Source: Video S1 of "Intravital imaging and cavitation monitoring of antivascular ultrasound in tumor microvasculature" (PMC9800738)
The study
The authors image blood vessels through a dorsal skinfold window chamber in living, anaesthetised nude mice while focused ultrasound drives injected Definity microbubbles. They compare vessels in FaDu-GFP tumours with normal vessels at 1, 2 and 3 MPa, and record acoustic emissions.

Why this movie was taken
It is the normal-tissue example (no tumour cells implanted) at 2 MPa. Red is 2 MDa TMR-dextran injected into the blood, marking the vessel lumen; red blood cells appear as dark voids. The green channel detects GFP or FITC; neither is expected here, and the source of the faint green is not stated. It is a single multiphoton plane, 30-75 µm deep, about 1.08 s per frame, for about 5 min covering microbubble injection and sonication. Ultrasound (about 1.05 MHz, 5 ms bursts every 10 s for 3 min) begins 10 s after injection; its exact start on the movie clock is not stated. Arrows and asterisks are authors' annotations. Scale bar 100 µm.

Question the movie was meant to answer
What, if anything, happens to normal vessels, the surrounding tissue and blood flow during the exposure, and when and where?

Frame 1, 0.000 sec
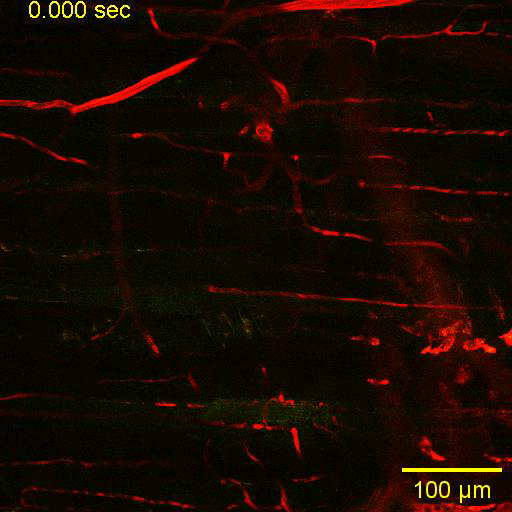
The tissue is living skinfold with an intact microcirculation. Its long, parallel capillaries probably run between fibres of the thin skeletal muscle layer of mouse skin, exchanging oxygen and solutes with them, while wider branching vessels feed and drain the bed. Endothelium, basement membrane and pericytes form the wall. None of these is labelled, so the wall's integrity must be inferred from whether the 2 MDa dextran, normally too large to cross it readily, stays in the lumen. Definity bubbles also stay in the blood, so ultrasound would make them oscillate or collapse against the endothelium, potentially causing leakage, rupture, spasm or stalled flow.

At this baseline, dextran is confined to sharp-edged lumens across most of the bed. Dark gaps break up the capillary plasma where red cells pass nearly in single file, and the wide vessels show lengthwise streaks, consistent with moving blood, though one frame cannot prove flow. Vessels that end abruptly probably just leave the optical plane.

Dextran signal is not purely luminal, however. Bright, granular clumps near the broad, hazy vessel may be perivascular macrophages that took up tracer, or earlier leakage. The haze itself is probably an out-of-focus vessel. These must not later be mistaken for ultrasound damage. The faint green along one fibre-like band is plausibly muscle autofluorescence.

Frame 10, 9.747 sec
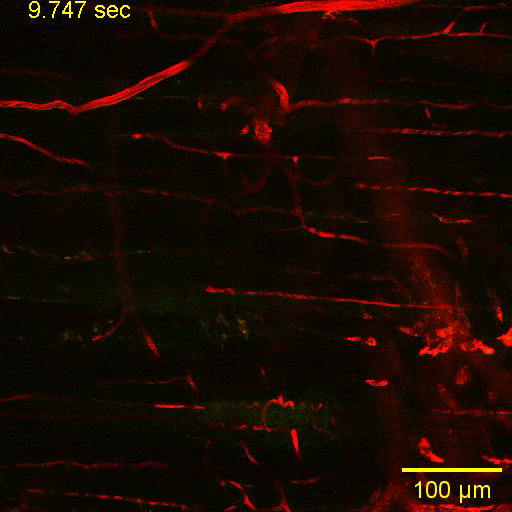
The microcirculation is perfused and intact, with no sign yet of an ultrasound response. Red cells are passing through the capillaries: the dark gaps in the plasma take up new positions in every scan, although sampling about once a second is too slow to give their speed or direction. In the wide upper vessel red cells still smear into lengthwise streaks. Dextran stays within sharp-edged lumens, and the pre-existing perivascular clumps do not spread, so there is no visible leak through the endothelium.

A compact, elongated bright body lies over the broad, hazy vessel in the 6.5 s scan only; it is absent one scan before and one scan after and leaves no residue. That argues against extravasation and suggests cargo carried in the blood, perhaps a dextran aggregate or tracer-laden leukocyte. Definity is unlabelled, so the body cannot be called a bubble.

The wide upper vessel now appears joined where it seemed interrupted, while some side branches fade. A slight change in tissue depth explains both better than recruitment or constriction, and supports the earlier reading of the abrupt ends.

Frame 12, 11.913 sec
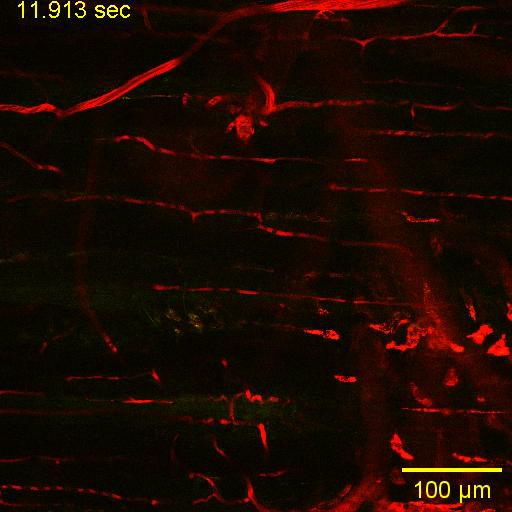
The first ultrasound burst has very probably arrived, jolting the skin, and a vessel below the plane probably leaks. In the scan that starts at 10.8 s, the tissue swings sideways by tens of micrometres and most of the way back in roughly 0.1 s, bending the perivascular clumps into zigzags. By 11.9 s, the bed has slid further the same way, by some 10 µm near the wide upper vessel and 25-30 µm around the clumps. A tumour recording from the same study shows vessels leaking in the scan with this same clock time, so a muscle twitch or gasp unrelated to ultrasound is now less likely.

In the 11.9 s scan a diffuse, rounded cloud of dextran roughly 100 µm across has appeared between the central capillaries, more than doubling the background there and veiling a blurred branching vessel beneath. That area was still clear just before the jolt. The cloud has no tubular outline, so extravasation from a deeper vessel explains it better than a vessel moving toward focus, although a depth change is not excluded. In chick membrane, bubbles driven at 1-3 MPa can pierce microvessel walls within a burst (PMC10945333).

The in-plane vessels keep sharp walls, and red-cell gaps remain, so none of them is visibly breached.

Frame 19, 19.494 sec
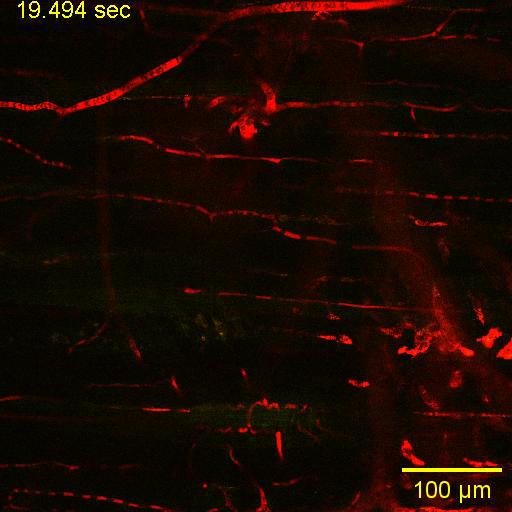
Blood flow falters within two seconds of the jolt and is slow by the end of this interval. In the wide upper vessel the lengthwise red-cell streaks break up at 13.0-14.1 s, partly return at 15.2 s, and give way to resolvable speckle from 17.3 s, because red cells now travel little during a scan. In a long capillary crossing the centre of the bed, red-cell gaps stop changing from about 16 s and move only with the tissue, so that capillary has stalled; other capillaries still rearrange.

The tissue rebounds after reaching its farthest point at about 13 s. Lower tissue returns some 15 µm, while tissue opposite the clumps overshoots by about 30 µm toward them and the clumps stay about 8 µm displaced the other way. The bed is therefore already shortening along its capillaries, probably by muscle contraction.

Squeezed feeders, an upstream arteriolar spasm, or lodged bubbles could each cut flow. The upper vessel's lumen looks only about 1 µm narrower than its original 8.5 µm, which a slight depth change could also produce. The dextran cloud between the central capillaries stays about the same size, so any deep leak was brief; no in-plane vessel shows a halo of its own.

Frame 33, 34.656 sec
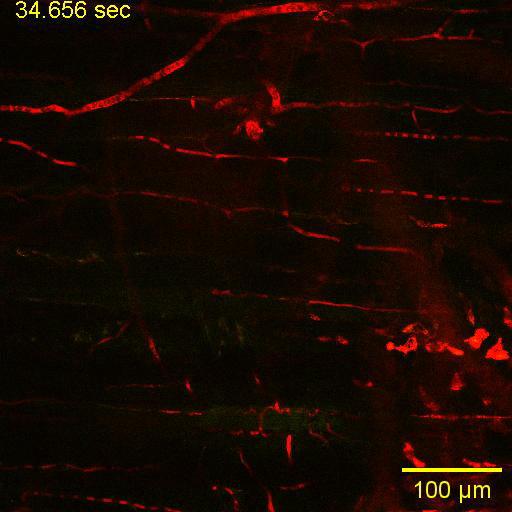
Flow now stops in several vessels while the tissue goes on shortening along its capillaries. In the straight beaded capillary crossing the hazy vessel, red-cell gaps still rearrange until about 22 s; from about 23 s they keep their order and spacing and only ride with the tissue. The wide upper vessel does the same from about 28 s, and the capillary above the straight one from about 33 s. Vessels halting one after another while their lumens stay open suggests that inflow has failed upstream, by arteriolar spasm or squeezed feeders; bubbles lodging in many vessels is also possible.

Tissue on one side moves about 20 µm toward the perivascular clumps, and the largest clumps move roughly 10 µm the opposite way, mostly after 28 s. This convergence favours slow muscle shortening, or relaxation of stretched skin, over a single ultrasound push; drift of the mount would not by itself make two sides converge.

A linking capillary and thin wavy fibres become visible as the hazy vessel dims, so the plane has also shifted in depth, which probably explains the clumps' altered outlines. The dextran cloud between the central capillaries persists at about twice its original background without clearly spreading, and no new leak appears.

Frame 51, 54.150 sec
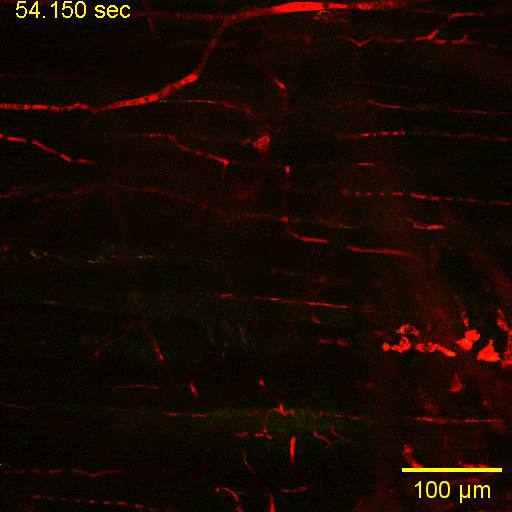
Blood stays stalled until a second jerk at 50.9 s, after which it begins to move again in the wide upper vessel. From 34.7 s to about 50 s, speckle in that vessel and gaps in several capillaries keep their pattern and only ride with the tissue. Smooth, dextran-bright stretches in the upper vessel widen during this standstill, so red cells and plasma are probably separating within a standing column rather than arriving unevenly.

In the 50.9 s scan the tissue jerks sideways by about 12 µm for roughly 0.05 s, almost exactly four 10 s periods after the first jolt. That timing fits a burst. From about 52 s the upper vessel's pattern changes from scan to scan, though a depth shift at the same moment weakens the link.

The bed lies nearly still before this jerk. Then tissue around the vessel's bend moves 10-25 µm toward the clumps in about 3 s, while the clumps hardly move, so the burst probably triggers local muscle shortening. The bend sharpens, which could add resistance.

The vessel's thinner middle stretch coincides with the depth shift, so it does not establish spasm. The dextran cloud remains about twice the original background to 50.9 s and fades slightly by 54.2 s; no in-plane vessel is seen to leak.

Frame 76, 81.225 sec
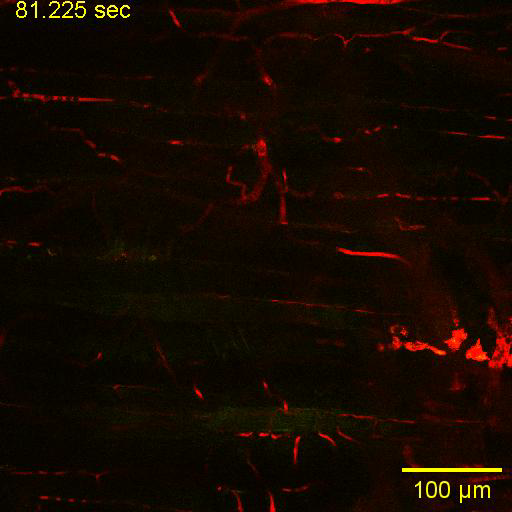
Flow returns briefly to parts of the bed and stops again, while the tissue keeps shortening along its capillaries. In two capillaries near the wide upper vessel, red-cell gaps change between scans until about 65 s and then hold their pattern. In the straight beaded capillary the gaps are fixed except for a short shift at about 68-72 s. Such stop-and-go flow in open vessels points to intermittent inflow, perhaps a feeder that relaxes and closes again, rather than lasting blockage. One segment near the large clumps stays smoothly filled with dextran, probably plasma with few red cells.

Autofluorescent spots at the far end of the bed from the large clumps move about 15 µm toward them, and those clumps move some 12 µm the other way, while the central clump hardly moves. No sharp jerk is visible, so this part of the shortening is gradual.

The wide upper vessel fades along its bend, most abruptly by 58.5 s, as a curved vessel and kinked side branch sharpen below the central clump. This exchange points to refocusing rather than closure. The dextran cloud fades over the same seconds but stays above its original background; the leaked dextran may be spreading, or the plane may be leaving it. No new leak appears.

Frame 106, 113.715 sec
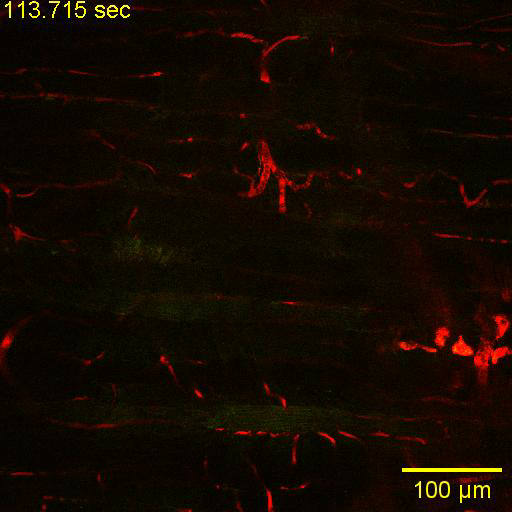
Much of the visible blood stands still, although the vessels remain open. In the two capillaries near the former wide upper vessel, red-cell gaps keep the same order and spacing and only ride with the tissue, and those in the straight beaded capillary do the same until it starts leaving the plane near 100 s. The tissue keeps deforming: the large perivascular clumps creep another 12-15 µm toward the bed's middle while the central vessels barely move. No sharp jerk is visible, so slow shortening or relaxation dominates.

Depth drift brings a small branching junction into view near the central clump, in the position of the vessel that lay blurred beneath the dextran cloud. Its two limbs visibly join from about 92 s, and by 113.7 s dark red-cell speckles are resolved inside, so its blood is slow or stalled. Its walls look sharp, and the cloud has faded nearly to its original background. The junction itself is therefore not visibly torn, but the plane may have passed below the leak.

The smoothly filled segment near the clumps fades by about 103 s as a V-shaped vessel and a beaded capillary sharpen nearby; it probably left the plane. The clumps separate into compact bodies 15-20 µm across, one with a dark centre that could be a nucleus, which favours tracer-laden macrophages over freely leaked dextran.

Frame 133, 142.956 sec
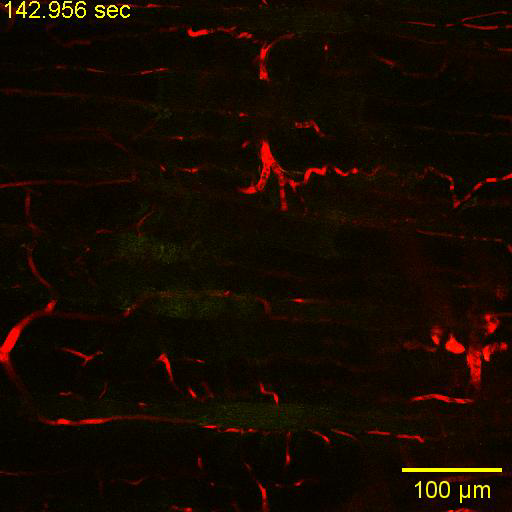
Red cells run again through some vessels while bursts still shake the tissue. In the V-shaped vessel above the clumps, the pattern is fixed until about 118 s and then changes in almost every scan, flipping several times between beaded and smooth. Red-cell-rich and red-cell-poor blood is therefore flowing through it. At the central junction, bright, nearly uniform plasma enters the right limb by 130.0 s and fills the upper limb by 131.0-132.1 s; the left limb stays grainy. Because the junction keeps its outline, refocusing is a poor explanation. Plasma has probably been skimmed into one branch while red cells linger in the other.

The tissue jerks sideways for some tens of milliseconds at 120.2 s, by about 4 µm, and at 131.0 s, by about 11 µm. Both fall on the 10 s rhythm of the earlier jerks, as ultrasound bursts should. Plasma was already entering the junction one scan before the second, so that burst did not start the change.

The curved vessel at the far end sharpens along with its connecting branches, so depth drift probably revealed it; reperfusion is possible. Clumps and V-shaped vessel creep another 8-13 µm toward the bed's middle, while the junction barely moves. One large clump now resolves into a speckled column about 15 µm wide, which could be a vessel segment. No new leakage halo appears.

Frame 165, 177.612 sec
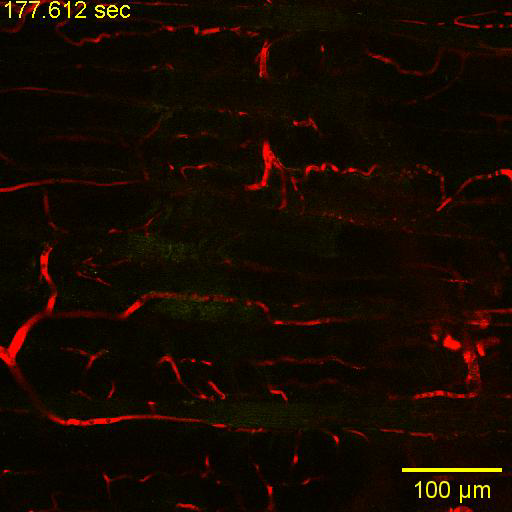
Flow fades again, to a creep in some vessels and a halt in others, while the tissue is still shortening along its capillaries. In the V-shaped vessel the shifting pattern freezes at about 147 s and afterwards only rides with the tissue. In the curved vessel at the far end, dark gaps edge along the lower limb in small steps from about 165 s, a few micrometres per second at most, and those in its ascending branch creep at only about 1 µm per second. Blood there still moves, but far more slowly than capillary flow normally does. Its long side branch brightens gradually as unconnected capillaries sharpen elsewhere, so continued depth drift explains most of this better than reperfusion.

The lower-left limb of the central junction loses its speckle by about 172 s, suggesting that red-cell-poor plasma has now reached it. The other limb fades, but a changed optical section could account for that, so I would not call it spasm.

The tissue jerks sideways by about 7 µm for some tens of milliseconds at 150.5 s, again on the 10 s rhythm. Otherwise the far-end branches and the V-shaped vessel each creep gradually, about 17 µm, toward the middle from opposite sides. The column beside the clumps now appears to curve into a capillary and varies between speckled and smooth, so it is probably a vessel; my macrophage reading was too broad. Dextran shows no new halo.

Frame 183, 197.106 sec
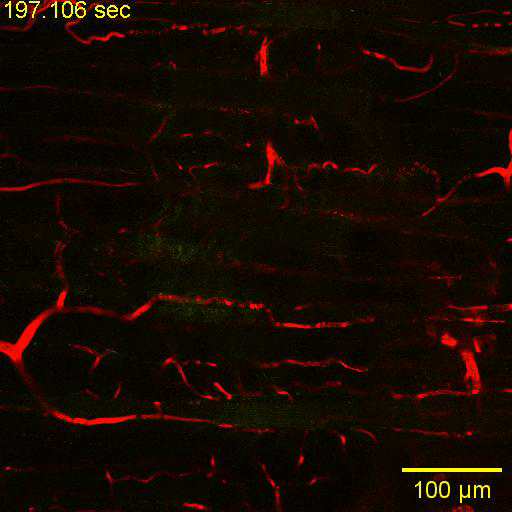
Blood is nearly at a standstill across most of the visible bed, though the vessels stay open. In the far-end vessel's long side branch, the gaps toward the tip shift once at about 184 s and then stay fixed relative to the wall. In the curved vessel's lower limb, separate gaps creep onward in small steps, and at least one remains near its far part at 197 s. The wide trunk newly drawn into view beside the V-shaped vessel, and the one near the clumps, show mostly smooth plasma. Such filling cannot by itself tell slow flow from stalled plasma.

The column beside the large clumps flips between smooth and faintly speckled within seconds, smooth at 178.7 s, speckled again near 184 s and smoother by 197 s. Its blood is probably still moving, and this supports reading it as a vessel.

The ascending branch dims from about 190 s along with small capillaries beside it, while its root stays bright. Depth drift explains this better than closure.

Shortening continues without visible jolts: the ascending branch and the V-shaped vessel each move about 14 µm inward, while the central junction barely moves. If the jolt at 10.8 s was the first burst, the three-minute exposure ends near 190 s, and no abrupt change marks that moment. No new dextran halo forms, so I see no breach of an in-plane vessel.

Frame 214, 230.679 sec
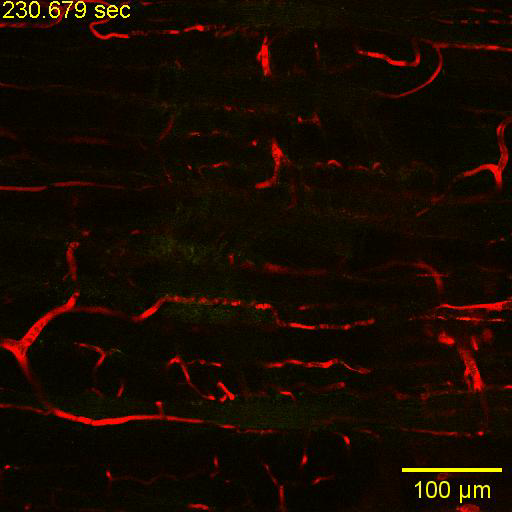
Flow restarts in the wide trunk near the large clumps, late in this interval. Its plasma is nearly uniform and changes little until about 225 s. At 226-230 s it darkens with red-cell streaks, and at 230.7 s bright plasma refills it; from 226 s its contents are new in every scan. In that same 230.7 s scan a soft-edged curved vessel that joins the trunk roughly doubles in brightness, while a neighbouring capillary does not change. This makes refilling with plasma much more likely than a depth shift, and its tubular form argues against leakage.

Recovery is uneven. The column beside the clumps is consistently speckled from about 205 s, so red cells have returned there. In the far-end vessel's lower limb a gap crawls at only about 1 µm per second, and the gaps in its long side branch stay fixed. Stasis therefore outlasts the bursts in some branches, if they ended near 190 s as scheduled, while others reopen to flow some 35 s later. A slowly relaxing upstream arteriole or easing tissue compression could do this.

Deformation continues but is now lopsided: the far-end branches move about 14 µm inward and the central junction 7 µm the same way, while the clumps move only a few micrometres. The V-shaped vessel fades gradually, probably leaving the plane. The vessel walls in view still hold dextran.

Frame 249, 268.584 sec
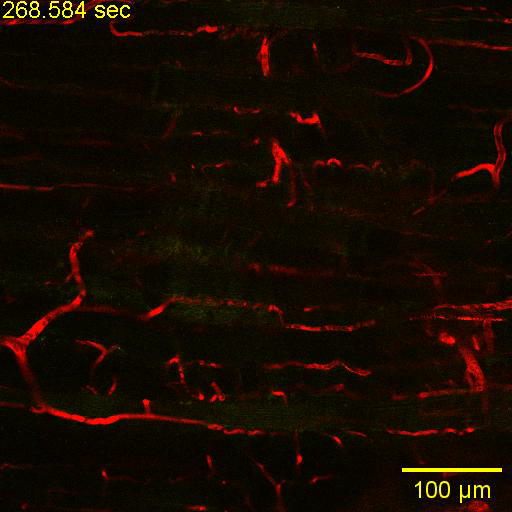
Flow keeps recovering in some open vessels, and the endothelium in view still holds its dextran. In a small capillary inside the far-end vessel loop, plasma is continuous and unchanging until about 238 s, then breaks abruptly into beads that shift from scan to scan, so red cells have re-entered and are moving in single file. The trunk near the clumps also shows new contents in every scan. The branching vessel on the clump side of the upper bed shows a dark core between bright margins by 268 s, consistent with red cells streaming behind a plasma layer. Recovery is incomplete: gaps in the far-end vessel's long side branch stay fixed, so that branch is still stalled.

The tissue now shears, as shortening along the capillaries nearly stops. The far-end loop's upper side branch moves roughly 10 µm toward the bed's middle while its long lower branch slides about 13 µm the other way, mostly after 249 s. Neighbouring muscle-fibre bundles probably slip past one another as they relax.

The ascending branch rejoins its root and the central junction gains limbs, which depth drift explains. The soft-edged curved vessel dims gradually but stays brighter than before it filled, while the trunk it joins keeps flowing; a changing mix of plasma and red cells fits this at least as well as drift.

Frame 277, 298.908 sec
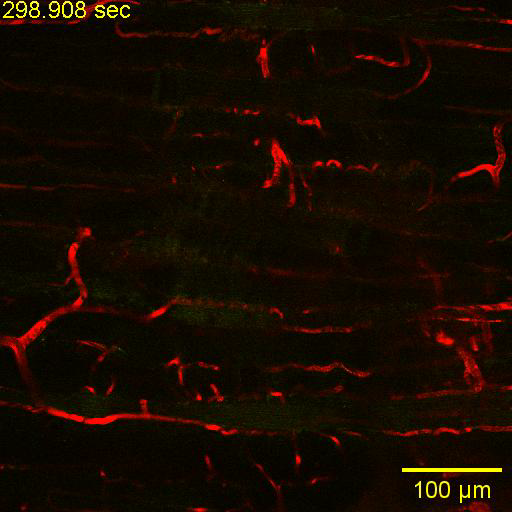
Blood moves through part of the bed as the recording ends, and the endothelium in view still holds its dextran. In the far-end vessel, red-cell gaps cross the lower limb intermittently from about 271 s, faster than a crawl. The trunk near the clumps changes its contents in every scan. The small capillary inside the loop stays beaded, with shifting gaps, through 293 s; by 299 s one limb is nearly continuous plasma while its side limb remains beaded, so red cells probably arrive intermittently. The far-end vessel's long side branch keeps the same gaps throughout, so it is still stalled although filled and open. In the branching vessel on the clump side of the upper bed, the dark core has given way to irregular dark patches, perhaps because flow is slower or red cells are spaced differently.

Deformation has largely subsided: the long lower branch slides only about 3 µm further, and the central junction holds its place. Fading in the loop's descending limb is gradual and spares its ends, suggesting slight depth drift.

No vessel in the plane has been visibly torn, so this normal tissue shows one probable deep leak and widespread but partly reversible stasis rather than destruction of its vessels. The order of jolt, shortening and stasis supports ultrasound as the trigger, without proving it.

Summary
Skin microvessels carry plasma and red cells past what are probably thin muscle fibres. At 0-10 s, dextran filled sharp-edged lumens, capillary red-cell gaps changed every scan, and red cells streaked through the wide upper vessel. In the scan starting at 10.8 s the tissue jolted, and by 11.9 s a diffuse dextran cloud about 100 µm across had appeared between the central capillaries, probably leaked from a deeper vessel. Streaks in the upper vessel broke up from 13.0 s. One vessel after another then stalled: a central capillary from about 16 s, a second from 23 s, the upper vessel from about 28 s. The cloud faded from about 52 s.

The tissue shortened along its capillaries by roughly a third, starting within seconds of the jolt and largely ending by about 230-240 s. Meanwhile the plane drifted in depth and replaced most vessels. Flow returned in episodes (about 52-65 and 118-147 s) and stopped again. A wide trunk restarted at 226 s and a small capillary at about 238 s, while one side branch was still stalled at the end.

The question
The movie answers most of it. Normal tissue showed a probable deep leak at 11.9 s, widespread stasis from about 16 s that was partly reversed after 226 s, and sustained deformation. No vessel in the plane was visibly torn. Sideways jerks lasting up to about 0.1 s began in the scans stamped 10.8, 50.9, 120.2, 131.0 and 150.5 s, all on one 10 s rhythm, and a tumour recording from the same study leaked in the scan stamped 10.8 s. Bursts therefore probably ran from 10.8 to about 190 s. This supports ultrasound as the trigger, but no sham exposure is shown, and a depth shift could contribute to the cloud. Local spasm cannot be judged where vessels left the plane, and small leaks could be missed.

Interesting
Stasis appears without visible damage to the stalled vessels. Arteriolar spasm, feeders squeezed by shortening muscle, or lodged bubbles could each stop inflow. I am confident of the stalling, because red-cell gaps ride with the tissue unchanged for tens of seconds, but not of its cause. Feeder-arteriole imaging, labelled bubbles and a vasodilator could separate these.

Sustained shortening, with a fresh surge around the upper vessel's bend after the 50.9 s jerk, suggests that bursts set off muscle contraction, although relaxation of stretched skin is possible. I am confident of the motion. Muscle calcium reporters, a neuromuscular blocker and bubble-free exposures would test it.

The dextran cloud fits a wall breach below the plane. In chick membrane, bubbles leave microvessels during bursts of 1-3 MPa and red cells usually leak after them (PMC10945333). I am fairly sure the cloud is real, less sure it is a leak. A depth stack before and after the first burst would decide.

